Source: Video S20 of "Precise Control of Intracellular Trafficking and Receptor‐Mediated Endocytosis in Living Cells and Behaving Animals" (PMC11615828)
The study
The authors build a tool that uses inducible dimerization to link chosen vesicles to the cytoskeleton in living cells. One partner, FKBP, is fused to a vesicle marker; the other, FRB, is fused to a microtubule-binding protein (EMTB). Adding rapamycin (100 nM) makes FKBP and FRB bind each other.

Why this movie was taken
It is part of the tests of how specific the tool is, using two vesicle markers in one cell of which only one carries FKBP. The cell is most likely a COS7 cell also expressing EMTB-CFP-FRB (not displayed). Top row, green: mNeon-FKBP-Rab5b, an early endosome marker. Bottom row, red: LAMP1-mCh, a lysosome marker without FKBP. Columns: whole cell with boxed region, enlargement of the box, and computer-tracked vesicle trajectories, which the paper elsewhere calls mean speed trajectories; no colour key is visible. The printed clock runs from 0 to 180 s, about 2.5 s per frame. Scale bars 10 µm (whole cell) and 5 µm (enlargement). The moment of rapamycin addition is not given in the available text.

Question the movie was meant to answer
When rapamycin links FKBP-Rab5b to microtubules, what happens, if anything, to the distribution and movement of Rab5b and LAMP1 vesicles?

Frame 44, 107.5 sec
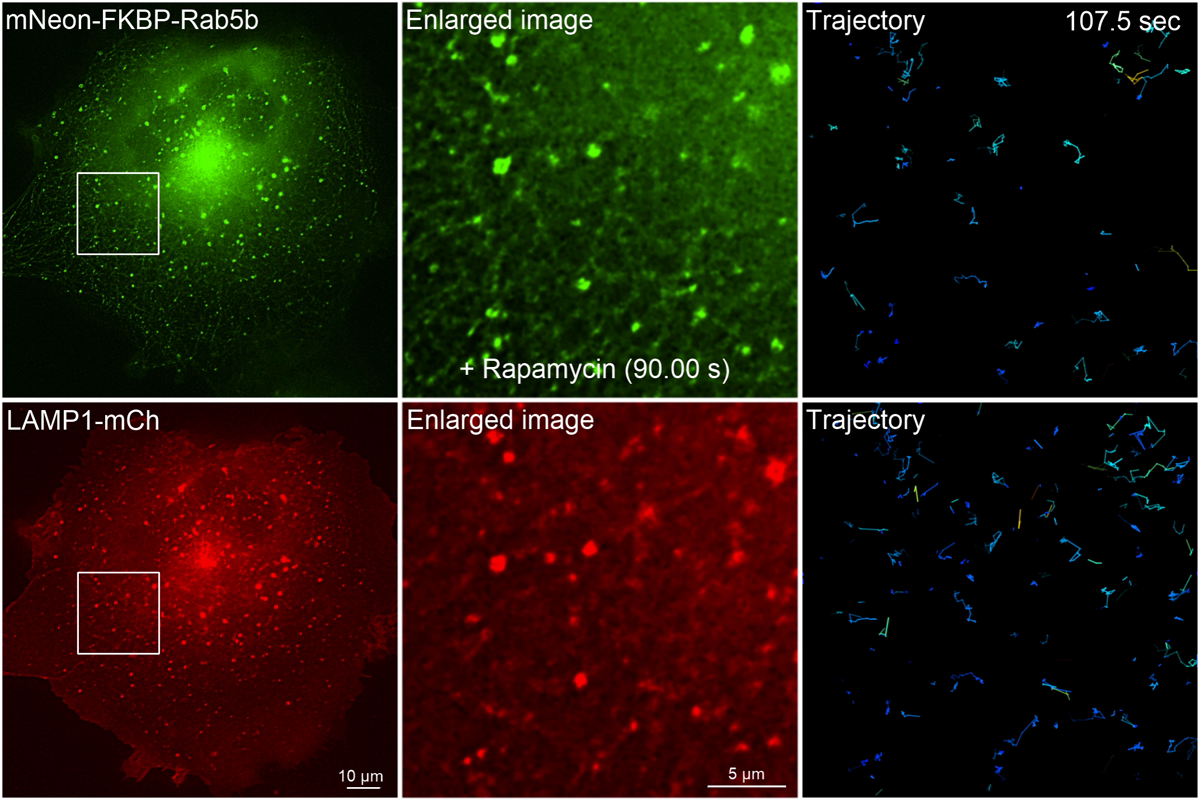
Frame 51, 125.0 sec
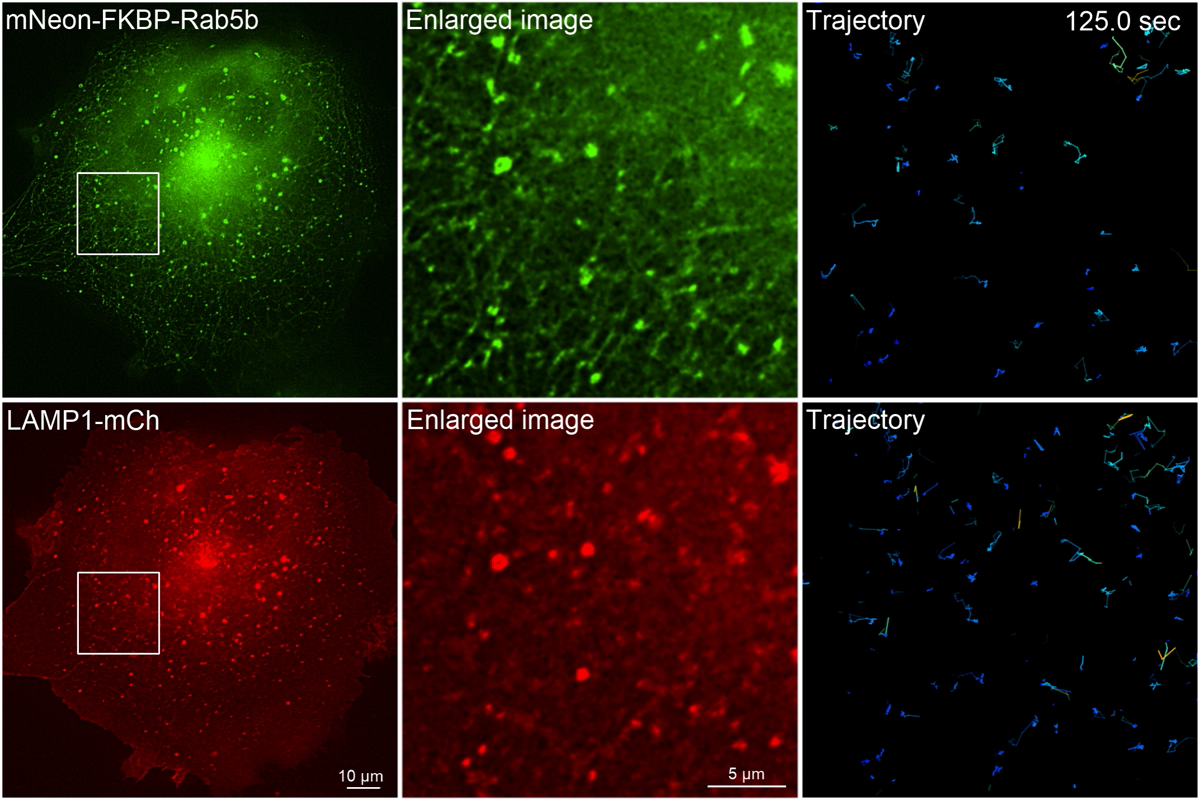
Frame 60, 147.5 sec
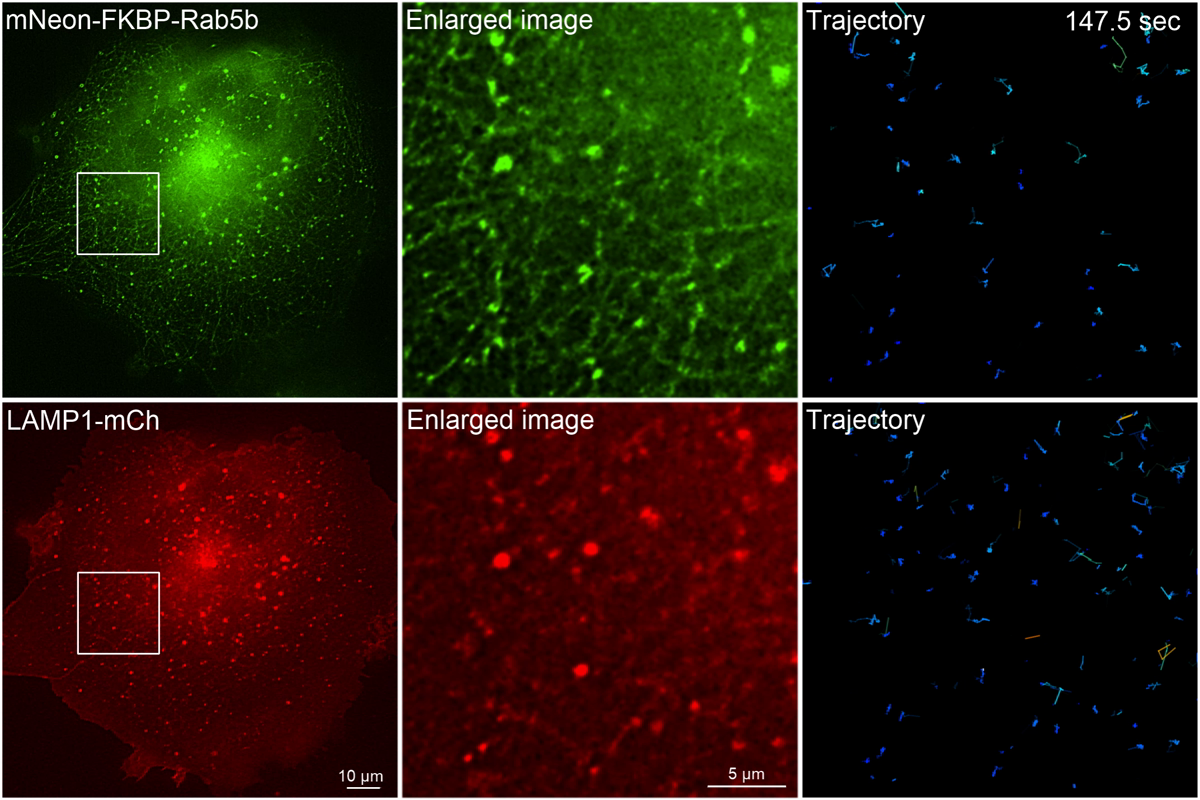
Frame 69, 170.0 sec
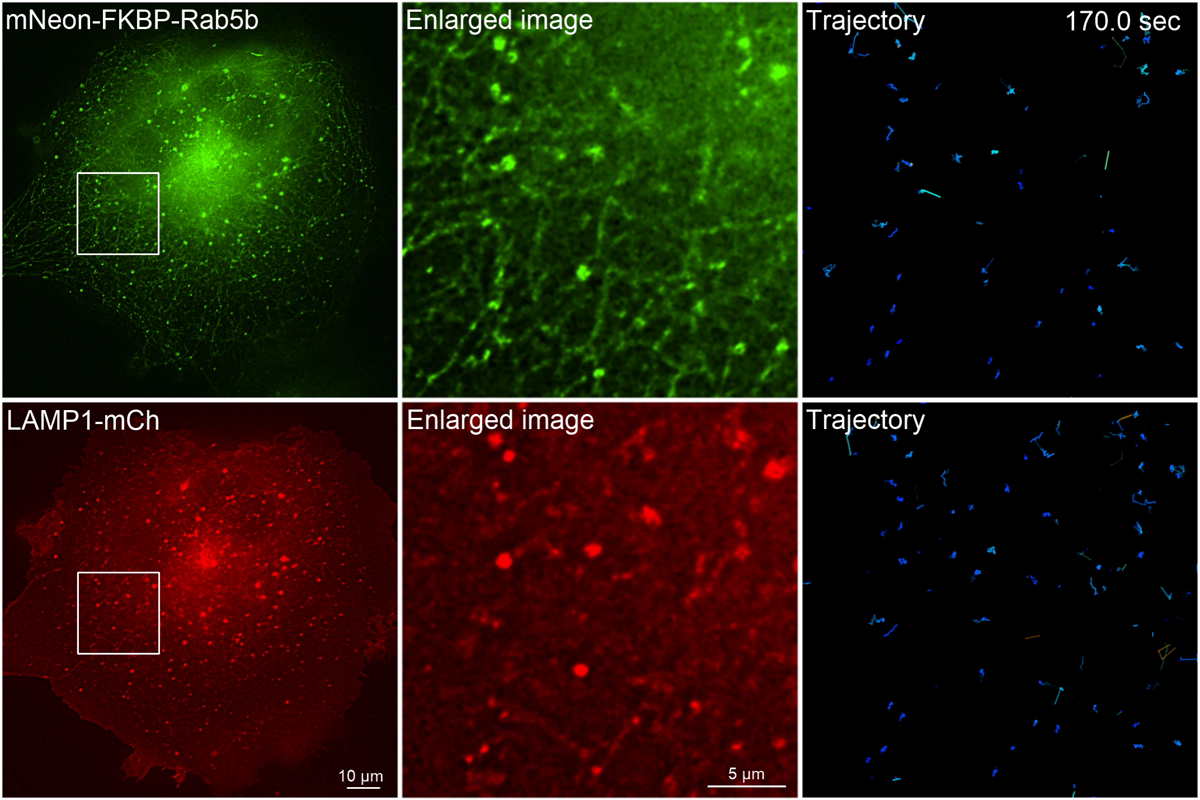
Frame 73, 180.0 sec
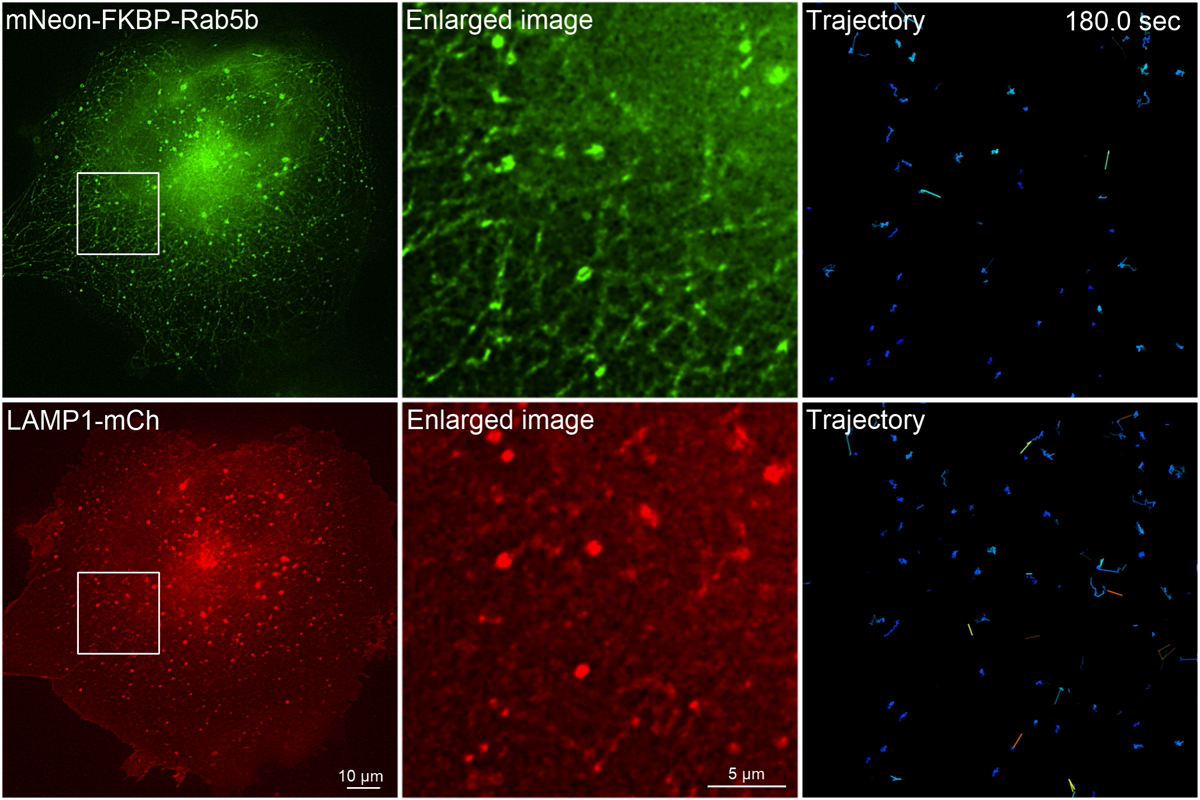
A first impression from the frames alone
LAMP1 carriers without FKBP stall almost as much as Rab5b: shared membrane, or microtubules turned into roadblocks?. Seen: LAMP1 movement falls with Rab5b (mean step about 0.24 to 0.09 µm in the notes), while LAMP1 never forms the filament network. Most brighter LAMP1 bodies carry Rab5b, so shared membranes explain much of the fall. The few Rab5b-poor bodies also end nearly still. Inference: a second mechanism could add to it. A lattice densely covered with EMTB-FRB and newly bound FKBP-Rab5b could obstruct motors on any cargo, or untagged organelles could be held through contacts with anchored endosomes. The notes considered only shared membranes. Against this, the Rab5b-poor bodies are few and several were slow beforehand.

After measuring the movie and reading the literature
LAMP1 stops because it shares Rab5b membranes
When early endosomes are clamped to microtubules, lysosome-marker vesicles in this one cell stop mainly if they carry the clamped protein themselves; the few without detectable Rab5b were already slow and change little, and unrelated cargo in three sister movies keeps moving, so nothing here shows microtubules becoming roadblocks.

What cannot be run comes first: no movie listed shows LAMP1 on a lattice clamped by soluble FKBP, so a roadblock for LAMP1 itself is untested directly.

The question is whether lysosome-marker vesicles without a clamp stop because they share membrane with clamped Rab5b endosomes, or because coated microtubules obstruct everything.

The overall fall is real in this one cell: 0.219 µm per 2.5 s (89 tracks) to 0.111 (52), with the same change visible without tracking.

Sorting LAMP1 bodies by their own green signal separates the two ideas. Rab5b-positive bodies fall from 0.268 (41 tracks) to 0.104 µm (28). Rab5b-poor bodies go from 0.158 (26) to 0.120 (8), p=0.51. The drops differ by 0.072-0.179 µm (95% CI). A stricter class agrees: 0.149 to 0.118, nine tracks on each side, p=0.72. The poor bodies 'end nearly still' chiefly because they began slow.

Several numbers go the other way. The low-green drop has a CI of 0.001-0.076 µm; large steps fall 16/283 to 2/126 (track-level p=0.11); 6 of 8 spanning low-green tracks slowed. All 4 fast low-green starters slowed, but so did 3 of 3 in a sham split before rapamycin, so selection explains that at least in part. Dim spots lie near the 0.05-0.09 µm floor. A modest fall is not excluded.

Unrelated cargo in three sister movies keeps most of its motion: TGN38 0.230 to 0.204 (p=0.13), peroxisomes 0.303 to 0.258 (p=0.037) and 0.377 to 0.355 (p=0.21), though clamped PCM1 in the TGN38 movie falls 0.503 to 0.075. The paper's controls also settle near 0.9. A fall of about 10% could be real, but cannot account for a halving.

The source paper already reports this: coupled curves in Fig. S15, LAMP1 sorted by FKBP in Fig. S16, with only positive bodies slowing (p=5e-4, against 0.84 and 0.52), and roadblocks rejected in the Discussion.

One loose end: in Video 18, Rab7a bodies without visible LAMP1-FKBP halt (10 tracks each side, 0.303 to 0.065), and the sham split does not explain it. Undetected FKBP is the simplest inference; contact tethering is possible.

Conclusion: shared membrane as the main cause, about 85%; already in print, no second mechanism shown.

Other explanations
1. Decorated microtubules as roadblocks for all cargo, main cause. About 3%. FOR: static obstacles cut kinesin-1 run length by about half in vitro (PMC7305210); Video 15 peroxisomes fall 0.303 -> 0.258, p=0.037, and the paper's own control curves settle near 0.9 (Fig. 2c; Fig. S14c), so a fall of about 10% is not excluded. AGAINST: 3 of 3 non-overlapping cargos keep most motion while the clamp works: PCM1 0.503 -> 0.075 µm in Video 16; Video 15 shows a green filament lattice and moving peroxisomes. Limit: other cargo, unmatched lattice density; roadblock for LAMP1 specifically is untested.
2. Contact tethering, or clamp below detection, as an extra contribution. About 8%. FOR: Video 18 marker-poor Rab7a bodies halt, 0.303 (10) -> 0.065 µm (10), p=0.00025; 4 of 4 fast starters 0.545 -> 0.090, with sham 3 of 3 not slowing (0.239 -> 0.302). AGAINST: different pair; dim FKBP may be undetected; some lie beside green bodies; sequential imaging can make fast bodies look falsely green-poor. In the assigned movie the low-green fall is small.
3. Rapamycin or imaging slows everything. About 2%. AGAINST: same three controls.
4. Tracking, bleaching or focus artefact. About 2%. AGAINST: tracker-free correlation, synthetic spots. It matters for the low class: random-place green median rises 1.5 -> 3.5 as filaments form, so before and after classes are not identical.

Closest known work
PMC11615828 (source, opened): same experiment, result and explanation; roadblock idea tested on other cargo and rejected. What is left as new here is only a within-this-cell sorting that agrees, plus one awkward class in Video 18.
PMC7305210 (opened): crowding and static obstacles impede kinesin-1 in vitro; same roadblock idea, no endosome clamp in cells.
PMC8106955 (opened): Rab5 and Rab7a coexist on hybrid maturing endosomes; supports shared membranes; the passages returned did not cover LAMP1 or clamps.
PMC8316374 (not opened, abstract): SNX19 tethers endolysosomes to ER and lowers motility; contact idea, different partner.

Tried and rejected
Looser green classes make Rab5b-poor LAMP1 seem to slow; the fall shrinks with stricter classes. Time course by instantaneous green: low-green 0.13-0.15 before, 0.11-0.12 from 105 s; high-green 0.24-0.28 to 0.07-0.09. Step-level Fisher treats steps of one track as independent; replaced by a track permutation. Following only fast starters is biased by regression to the mean, shown by the sham split. Green scoring of Video 18 after rapamycin failed in a check and was redone. Channel cross-correlation gave no usable peak for Videos 15 and 17; their panel offset is assumed, as is Video 16's; whole-cargo speeds do not depend on it. Searches for earlier clamp-induced co-arrest returned nothing closer than the source.

